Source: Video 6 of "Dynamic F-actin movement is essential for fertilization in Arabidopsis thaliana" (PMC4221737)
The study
In flowering plants, which lack centrosomes, the authors ask how the sperm nucleus reaches the female nucleus after gamete fusion. They image the cytoskeleton in the egg cell and the larger central cell of Arabidopsis ovules, and perturb actin, a Rho-GTPase, myosin and microtubules.

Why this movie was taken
It belongs to a drug test of myosin. A dissected wild-type ovule, taken 2 days after emasculation and containing a mature, unfertilized central cell, was placed in assay medium with 50 mM of the myosin inhibitor BDM (2,3-butanedione monoxime). Lifeact-Venus, driven by the central cell-specific FWA promoter, marks F-actin in the central cell (white). Single panel, spinning-disk confocal; time-lapses in the study used several z-planes. The nucleus and cell ends are not labelled. The printed clock runs from 00:00 to 15:00 (presumably min:s) over 61 frames, about 15 s per frame if evenly spaced; the caption instead says 30-s intervals. No scale bar.

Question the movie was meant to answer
How does F-actin in the mature central cell behave over time when myosin is inhibited?

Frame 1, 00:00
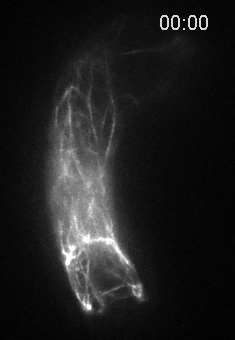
The central cell is the large, vacuolate partner of the egg. Fertilized by the second sperm, it gives rise to endosperm. Because flowering plants lack centrosomes, the sperm nucleus cannot rely on a centrosomal microtubule aster to reach the female nucleus. In untreated Arabidopsis central cells, F-actin cables are known to form a meshwork that moves steadily inward from the cell periphery toward the nucleus, even before fertilization. Myosins could power that flow by sliding or pulling on cables, and BDM tests this, though it is a blunt inhibitor with effects beyond myosin.

Here the unfertilized cell still holds an extensive F-actin network: Lifeact-Venus marks long, mostly lengthwise cables that branch and cross, so at this time point the drug has not abolished filaments or bundles. Actin is densest around a dark, dome-shaped region at one end, in a thick arc with bright knots where cables converge. This is probably the micropylar end, with the unlabelled egg apparatus indenting the central cell, though a vacuole could also exclude signal. The knots may lie near the nucleus, which is unmarked, or may be drug-induced aggregates. Cables toward the opposite, probably chalazal, end look sparser, partly because they may lie out of focus. One frame cannot show whether the network is moving.

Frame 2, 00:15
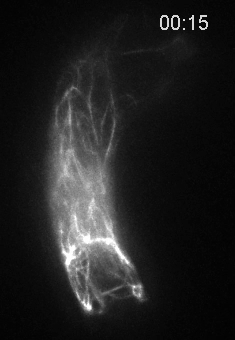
Over these 15 s the central cell keeps its main F-actin scaffold almost fixed while finer strands rearrange locally. The long cables toward the probable chalazal end, the thick arc around the dome and its brightest knot hold their positions, so the ovule has not drifted and local differences are more likely to be real. Beside the dome, a rounded knot becomes less distinct from the larger one next to it, and the fine mesh below them changes its pattern of gaps. In mid-cell, short strands sharpen or fade without a shared direction.

This probably reflects filament turnover, bundling or small cable displacements, any of which could continue with myosin inhibited, although strands shifting in depth could look similar. No coherent inward movement is evident, which would fit reduced myosin-driven transport, but one interval is too short to distinguish blocked flow from slow flow.

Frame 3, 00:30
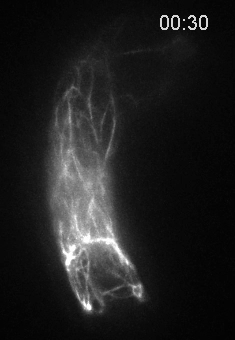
The central cell again keeps its F-actin scaffold in place while the finer strands between the fixed points remodel. The two big knots flanking the dome, the arc joining them and the apex of the forked bundle in mid-cell have barely moved in 30 s, so the cables meeting there are not visibly being reeled inward.

Just above the arc, the forked bundle now resolves into thinner strands, one of them traceable almost down to the arc. Further up, a slanting cable becomes crisper while neighbouring strands blur. Filaments may be joining or leaving bundles, or cables may be shifting slightly in depth. Turnover by polymerization and severing does not need myosin, so such local change could persist under BDM.

The rounded knot that seemed to merge with its neighbour at 00:15 is still recognizable, so that was probably no lasting fusion. A stable scaffold fits slowed myosin-dependent flow, but slow drift would still escape notice over this time.

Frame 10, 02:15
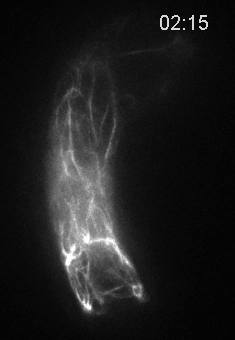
Over almost two minutes, the central cell keeps its F-actin anchor points in place while reshaping the cables between them, so the network is remodelling without visibly travelling. The knots flanking the dome, the arc and the fork apex in mid-cell hold their positions, as do the long cables toward the probable chalazal end. Sustained inward flow should by now have begun to shift these landmarks, so its absence strengthens the case for slowed transport, though very slow drift remains possible.

The clearest change is in mid-cell. The slanting cable sharpens late in the interval and now looks almost continuous with the fork below it, while the fork's thick stem thins. Left of the fork, a short, thick bundle gives way to a longer, thinner strand. Filaments are probably regrouping among bundles through turnover and crosslinking, which need not require myosin; residual myosin activity or shifts in depth could also contribute.

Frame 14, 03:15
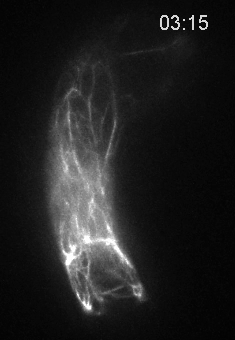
The central cell keeps rebuilding thin F-actin strands without carrying the network inward. The clearest event is in mid-cell, left of the fork: the long strand is still continuous at about 02:45, but by 03:00 a gap opens in its upper part. At 03:15 a small bright remnant remains near its former upper end, above a shorter, straighter strand. The remnant does not move steadily toward the dome, so severing or local disassembly is more likely than the strand being reeled in, though part of it may have slipped out of focus.

The fork also reorganizes: its slanting left limb weakens and a more upright, kinked strand becomes clearer, while its right limb sharpens near the arc. Filaments are probably being redistributed among bundles. The knots, arc and lower end of the cable right of the fork hold position, so after more than three minutes, strand remodelling looks separable from bulk flow. Without an untreated control here, that stability cannot be pinned on myosin inhibition alone.

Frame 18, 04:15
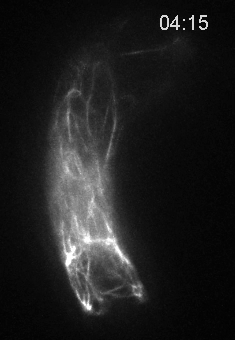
The central cell is now dismantling part of a mid-cell F-actin link while its anchor points stay put. The slanting cable that seemed continuous with the fork fades over its lower stretch from about 03:30, leaving a gap above the fork by 04:15. Its remaining upper part and the short bundle beside it form a narrow arch. The cable thins in place rather than shortening toward the dome, which suggests filament loss or regrouping, although a tilt out of focus could look similar. The small remnant noted at 03:15 also fades close to where it was, further evidence against its being reeled in.

Toward the probable chalazal end, the middle long cable bows sideways and its lower part dims, so some strands can still bend or slide, perhaps through residual myosin activity, cytoplasmic movement or changing tension. The knots, arc and fork apex remain fixed after more than four minutes, so these movements do not add up to a shared inward flow.

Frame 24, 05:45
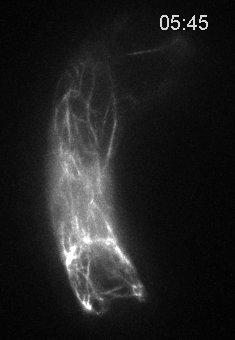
The central cell is now adding or strengthening F-actin links at both ends while its fixed points stay where they were. Toward the probable chalazal end, the middle long cable, whose lower part had dimmed by 04:15, becomes traceable again down toward mid-cell, and by 05:15 a side strand joins it to the cable on its left, just where the middle cable is now kinked. A strand along the cell's left edge also sharpens, running up to the hooked cable. Polymerization or bundling could build such links without myosin. The kink suggests that the cables still flex locally, though part of the recovery may be a shift in depth.

At the probable micropylar end, a strand across the dome's mouth strengthens toward the right corner while the straight strut beside it weakens at its outer end, and a rim begins to close around a small dark space at the left corner. The arc's crest thins slightly without moving.

In mid-cell, the narrow arch opens into crossing strands, and the fork's thick part thins only at the end, as a faint strand emerges to its left. The knots, arc and fork apex still do not advance. Remodelling thus includes gains as well as losses, so the lack of bulk flow does not mean actin is frozen.

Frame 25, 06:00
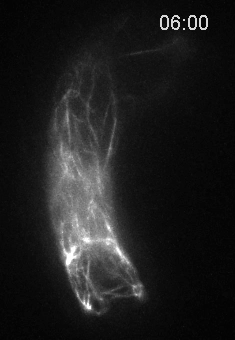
The central cell changes its F-actin only slightly over these 15 s, around anchors that do not move. The fork apex, the arc with its knots and the bright segment of the fork's right limb stay in place, so there is still no sign of cables being drawn inward.

The large knot on the dome's left flank keeps the short hooked strand and small dark gap at its upper right that it has had since 00:00. Such a standing loop fits a junction where several bundles meet, although a drug-induced clump with attached filaments is not excluded.

In mid-cell, the fork's stem looks looser below its apex, as if its filaments were splaying apart. The short strand left of the fork looks dimmer, but the whole field is nearly a tenth dimmer at this time point, so that is no evidence of filament loss. One interval cannot establish whether the loosening lasts.

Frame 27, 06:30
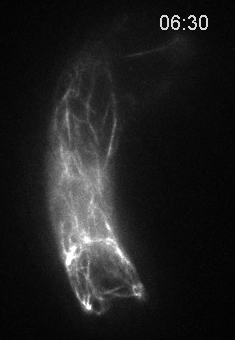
The central cell is reconnecting F-actin in mid-cell while its main junctions hold still. At the fork, the loosened apex sharpens by 06:15, and by 06:30 a faint strand runs upward from it, partly bridging the gap noted at 04:15. Filaments are probably being added or re-bundled there without the apex moving toward the dome, although a strand tilting into focus could look the same.

Toward the probable chalazal end, the side strand that reached the middle long cable by 05:15 is still in place, and the middle cable stays kinked where the two meet. This link has therefore lasted for more than a minute, which favours a real crosslink over a passing focus effect. At the micropylar left corner, the rim of F-actin around the small dark space becomes almost complete, another slow gain.

The short strand hooked onto the large left knot persists with its dark gap. The knots and arc still show no shared displacement, consistent with suppressed transport but continuing turnover and crosslinking.

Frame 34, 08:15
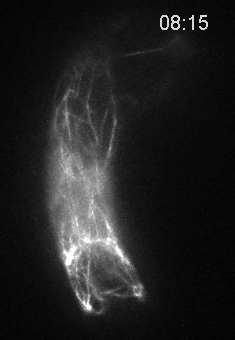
The central cell is now consolidating some F-actin cables toward the probable chalazal end, again without moving its anchors. The middle long cable is by 08:15 a crisper, nearly continuous strand in its lower part, and the side link from its left neighbour still joins it at the kink, about three minutes after it formed. A short strand between the middle and right cables also sharpens by about 07:00 and remains visible. Filaments are probably being bundled or added along existing tracks, though cables settling into focus could contribute.

In mid-cell, a faint strand emerges below the fork toward the arc by 08:15, while the fork apex stays put, so a link can apparently form without being pulled tight. The strand hooked onto the large left knot persists, but its dark gap becomes less distinct, perhaps as filaments pack together. At the dome's mouth, the straight strut keeps losing its outer attachment while the neighbouring strand stays strong.

After more than eight minutes, the knots and arc show no net inward advance, making all but very slow bulk flow unlikely here, while local turnover continues.

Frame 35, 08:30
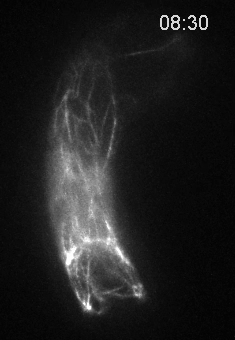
The central cell keeps most of its F-actin links unchanged over these 15 s while one mid-cell track begins to return. A slanting strand becomes traceable well above the fork, along the path that was faint after 04:15, and neither its upper end nor the fork apex shifts. Filaments are probably being added or re-bundled there, although a small tilt into focus could contribute.

Toward the probable chalazal end, the side link between the left and middle long cables persists, as does the short strand between the middle and right cables. The faint strand between fork and arc remains visible, which supports a real link there. The cell as a whole is slightly dimmer at this time point, so small losses of brightness in the middle cable, the arc and the short strand left of the fork are not evidence that filaments have left them.

Both knots and the fork apex hold position, with no sign of renewed inward flow.

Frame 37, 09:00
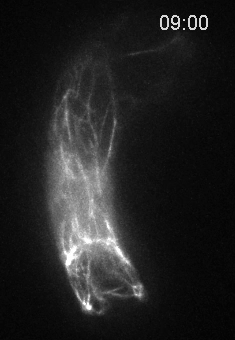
The central cell is joining F-actin strands into a longer track through mid-cell, while the ends of that track stay where they were. The slanting strand that was traceable only well above the fork at 08:30 extends lower by 08:45, and by 09:00 it runs nearly unbroken into the fork apex, closing the gap first seen at 04:15. The apex does not rise to meet it, so filaments are probably being added or bundled along the gap rather than pulled together. A second strand to its right, below the middle long cable, sharpens over the same 30 s, so a shift of this region into focus could explain part of the gain.

Just above the arc, the short strand left of the fork begins to extend down to the arc, as a faint curved link. Toward the probable chalazal end, the side link between the left and middle cables remains in place. The arc and its knots hold position, so links between fixed junctions are being rebuilt without visible inward transport.

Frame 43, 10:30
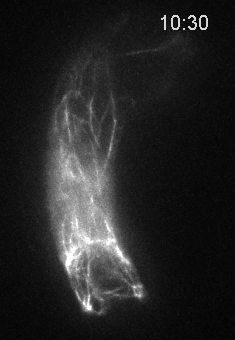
The central cell holds its new F-actin track through mid-cell for about a minute and then lets it fade, while its anchors stay put. The strand joining the slanting cable to the fork stays traceable until about 10:00, weakens by 10:15, and by 10:30 only a faint trace crosses the gap just above the fork apex. The apex neither rises nor sinks as the link fades, and the strand dims in place rather than retracting, so disassembly or unbundling is more likely than pulling. The fork's body also thins, while the faint strand from it to the arc persists.

Toward the probable chalazal end, the middle long cable sharpens from about 09:45 and bows slightly by 10:30, meeting the short strand beside it in a clear V. Filaments may be bundling there, but opposite changes at the two sites could also reflect a small shift in focus.

The arc and its knots show no inward advance after ten and a half minutes, so links between anchors remain reversible without bulk flow.

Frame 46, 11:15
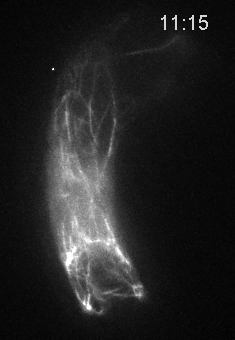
The central cell re-forms its mid-cell F-actin link almost as soon as it fades. By 10:45 the slanting cable again reaches down to the fork apex, and it stays traceable through 11:15 while the apex holds position. This quick return along the same path makes the disassembly I favoured at 10:30 less secure: reversible bundling or a small shift in depth now fits at least as well.

Just above the arc, the short strand left of the fork connects clearly down to the arc by 11:00. At 11:15 it looks looser and more splayed but still reaches the arc, so this attachment is holding. Toward the probable chalazal end, the hooked cable extends into an arch reaching the middle long cable. Crosslinking or added filaments could build this bridge, though sharper focus there may contribute.

The arc and its flanking knots still do not advance, so connections change without visible inward transport.

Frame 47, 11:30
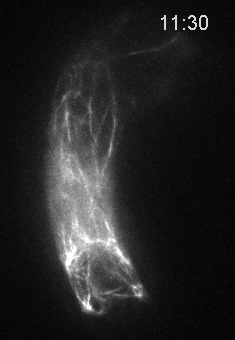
The central cell keeps its new F-actin attachment to the arc over the dome while undoing a bridge toward the probable chalazal end. The strand left of the fork, already joined to the arc at 11:00, now looks like a broad, slanting band running into the arc's left part. Its upper end stays about where it was, so the band was probably built by filaments being added or bundled along the gap rather than reeled in. At the large left knot, a fine strand curves along the dome's edge, which fits a junction that gains and loses filaments.

The arch from the hooked cable fades before the middle long cable, leaving a short hook, so the bridge seen at 11:15 was brief or passed through focus. The side link lower down, between the left and middle cables, remains. A small crosswise strand in mid-cell also blurs in place.

The slanting cable still reaches the fork apex, and the apex, knots and arc do not advance, so remodelling continues without visible bulk flow.

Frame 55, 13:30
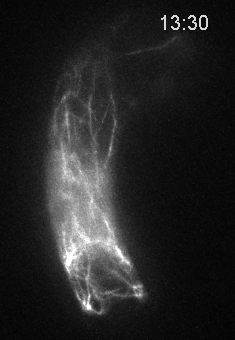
The central cell is thinning the F-actin arc over the dome without moving it inward. The loss is gradual, not sudden: the arc's crest has been losing contrast since about 02:30 and by 13:30 stands out from its surroundings only about half as strongly as at 00:00. By now the compact bright junction at its right end has also blended into the adjoining strands. The right flank has kept its strength throughout, so uniform photobleaching is unlikely to explain this. Filaments are probably leaving or spreading out of the arc, though a small tilt could contribute.

The band left of the fork looks beaded around 12:30 but stays attached to the arc, now a lasting link. The slanting cable weakens and recovers, and by 13:30 the fork's right limb is traceable from apex to arc. Toward the probable chalazal end, the short strand forming the V fades in its lower part.

The fork apex and left knot still do not advance: after 13.5 minutes, even anchor sites change composition without visible bulk flow.

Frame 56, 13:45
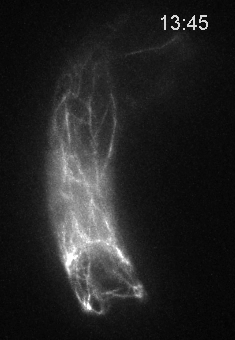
The central cell may be tightening F-actin slightly in the arc over the dome within 15 s, without the arc moving. The diffuse crest at 13:30 is now a somewhat crisper line, with bright points near its middle and where the right flank joins. Filaments may have re-bundled along the same path, though a small focus shift explains so small a gain equally well. It restores only a little of what the arc has lost since the start, so the long-term thinning stands.

In mid-cell, a crosswise strand between the left cable and the slanting cable sharpens in place, perhaps through bundling. Toward the probable chalazal end, the short strand rejoins the middle long cable to re-form the V, so this contact looks reversible.

The fork apex, left knot and right flank still hold position, so these local exchanges produce no visible inward flow.

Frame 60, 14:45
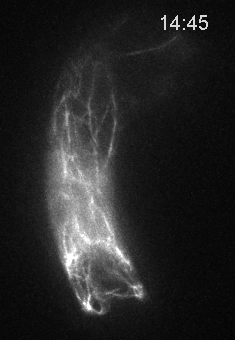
The central cell strengthens an F-actin link feeding into the arc over the dome while the arc itself loosens again, with neither end of the link moving. The fork's right limb, a short bright segment with a faint upper part at 13:45, becomes an almost continuous strand from apex to arc by 14:45. Filaments are probably being added or bundled along an existing track. The slanting band left of the fork stays attached to the arc, little changed.

The arc's crest stays fairly crisp until about 14:30 and turns diffuse at 14:45, so its tightening lasted less than a minute. Because the limb beside it sharpens at the same time, a uniform loss of focus is unlikely, though a slight tilt could still contribute. Toward the probable chalazal end, the V persists.

After almost 15 minutes, the fork apex, left knot and right flank remain in place. Actin thus stays dynamic locally without visible inward flow, consistent with myosin-dependent transport being suppressed, though one treated cell cannot prove it.

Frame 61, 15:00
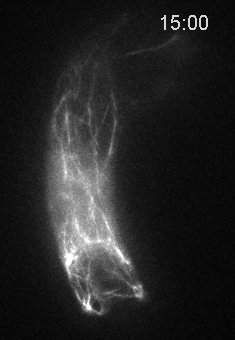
The central cell ends the movie still reconnecting F-actin between fixed junctions. The fork's right limb still joins apex and arc, and the slanting cable meets the apex from above. A thin strand from the fork's stem can again be traced to a bright point in the middle of the arc, along the path of the earlier faint link. The arc sharpens a little, yet its crest remains only about half as distinct as at 00:00. Filaments are probably re-bundling along existing paths, but several strands crispening within 15 s could also reflect slightly better focus.

At the micropylar left corner, the rim around the small dark space is now a clear ring. Toward the probable chalazal end, the middle long cable extends more clearly into mid-cell.

The fork apex, left knot and right flank finish within about 2% of the cell's width of where they began. Over 15 minutes, then, actin bundles kept forming, loosening and reconnecting without the sustained inward flow known from untreated cells (PMC6491811). In the study's untreated companion movie, strands on the chalazal side of the nucleus move toward it at roughly 2% of the cell's width per minute; here the average is close to zero, taking the nucleus to lie just above the arc. This supports a role for myosin in moving the network rather than maintaining it, limited by BDM's off-target effects and by comparing single cells.

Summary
The mature central cell supports its large, vacuolate body with long F-actin cables joined at junctions. The densest actin surrounds a dome at the probable micropylar end, just below where the nucleus lies in the study's untreated central cell. In untreated cells, this meshwork is known to move steadily inward toward the nucleus, in step with the sperm nucleus after fusion (PMC6491811).

Under BDM, the cell kept its cables and junctions from 00:00 to 15:00. The left-flank knot, right flank and mid-cell fork stayed within about 2% of the cell's width of their starting places while the strands between them changed. A strand left of the fork broke up at about 03:00–03:15. The slanting link to the fork faded by 04:15, returned by 09:00, faded again at 10:30 and was traceable by 10:45 and at 15:00, without quite vanishing in between. Other changes lasted: a side link between the left and middle chalazal cables formed by about 05:15 and stayed, a band left of the fork joined the arc by 11:00, and strands at the dome's mouth were rearranged. The arc's crest lost about half its contrast, gradually from about 02:30, while the right flank did not. Turnover and bundling probably explain these changes, with small focus shifts contributing.

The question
With BDM present, F-actin in this central cell remained filamentous and locally dynamic but showed no sustained inward flow. The frames at 00:00, 04:15, 08:15, 11:30 and 15:00 show this best: the left-flank knot and fork apex barely shift, while the links between them differ. In the study's untreated companion movie, strands chalazal to the nucleus move toward it at roughly 2% of the cell's width per minute and the meshwork is largely rearranged within minutes. Here the same motion averages close to zero. The companion cell treated with NEM, another myosin inhibitor, is similarly slow.

The movie answers the descriptive question clearly for one cell, but only partly answers whether myosin drives the flow. The nucleus is unmarked, there is no washout, slow drift or movement through depth could be missed, and BDM may affect other processes. In tobacco, BDM at up to 20 mM did not stop sperm nuclear migration (PMC5320560), and genetic evidence for myosin's role was still awaited in a 2019 review (PMC6491811). The result is consistent with myosin moving the network rather than being needed to maintain it.

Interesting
1. The central cell seems to rebuild links along old paths, notably the slanting cable to the fork (04:15, 09:00, 10:45). Stable membrane or organelle attachments might guide regrowth. Confidence is moderate, because focus shifts could mimic it. Fast volumetric imaging with a second actin marker, with and without latrunculin, would test this.

2. At the micropylar left corner, F-actin increasingly outlines a small, round dark space about a fifth of the cell's width across, vague at 00:00, almost closed by 06:30 and a clear ring at 15:00. Actin could be enclosing a vacuole or organelle, or bordering a neighbouring cell. I am fairly sure of the ring but not its identity. Tonoplast, plasma-membrane and nuclear markers would identify it.

3. The arc and its left knot gradually lose contrast while the right flank stays strong, so actin structures around the dome may differ in stability. Confidence is moderate, since tilt and rising haze could contribute. Photobleaching recovery at each junction, in control, BDM and dominant-negative myosin cells, would compare their turnover.

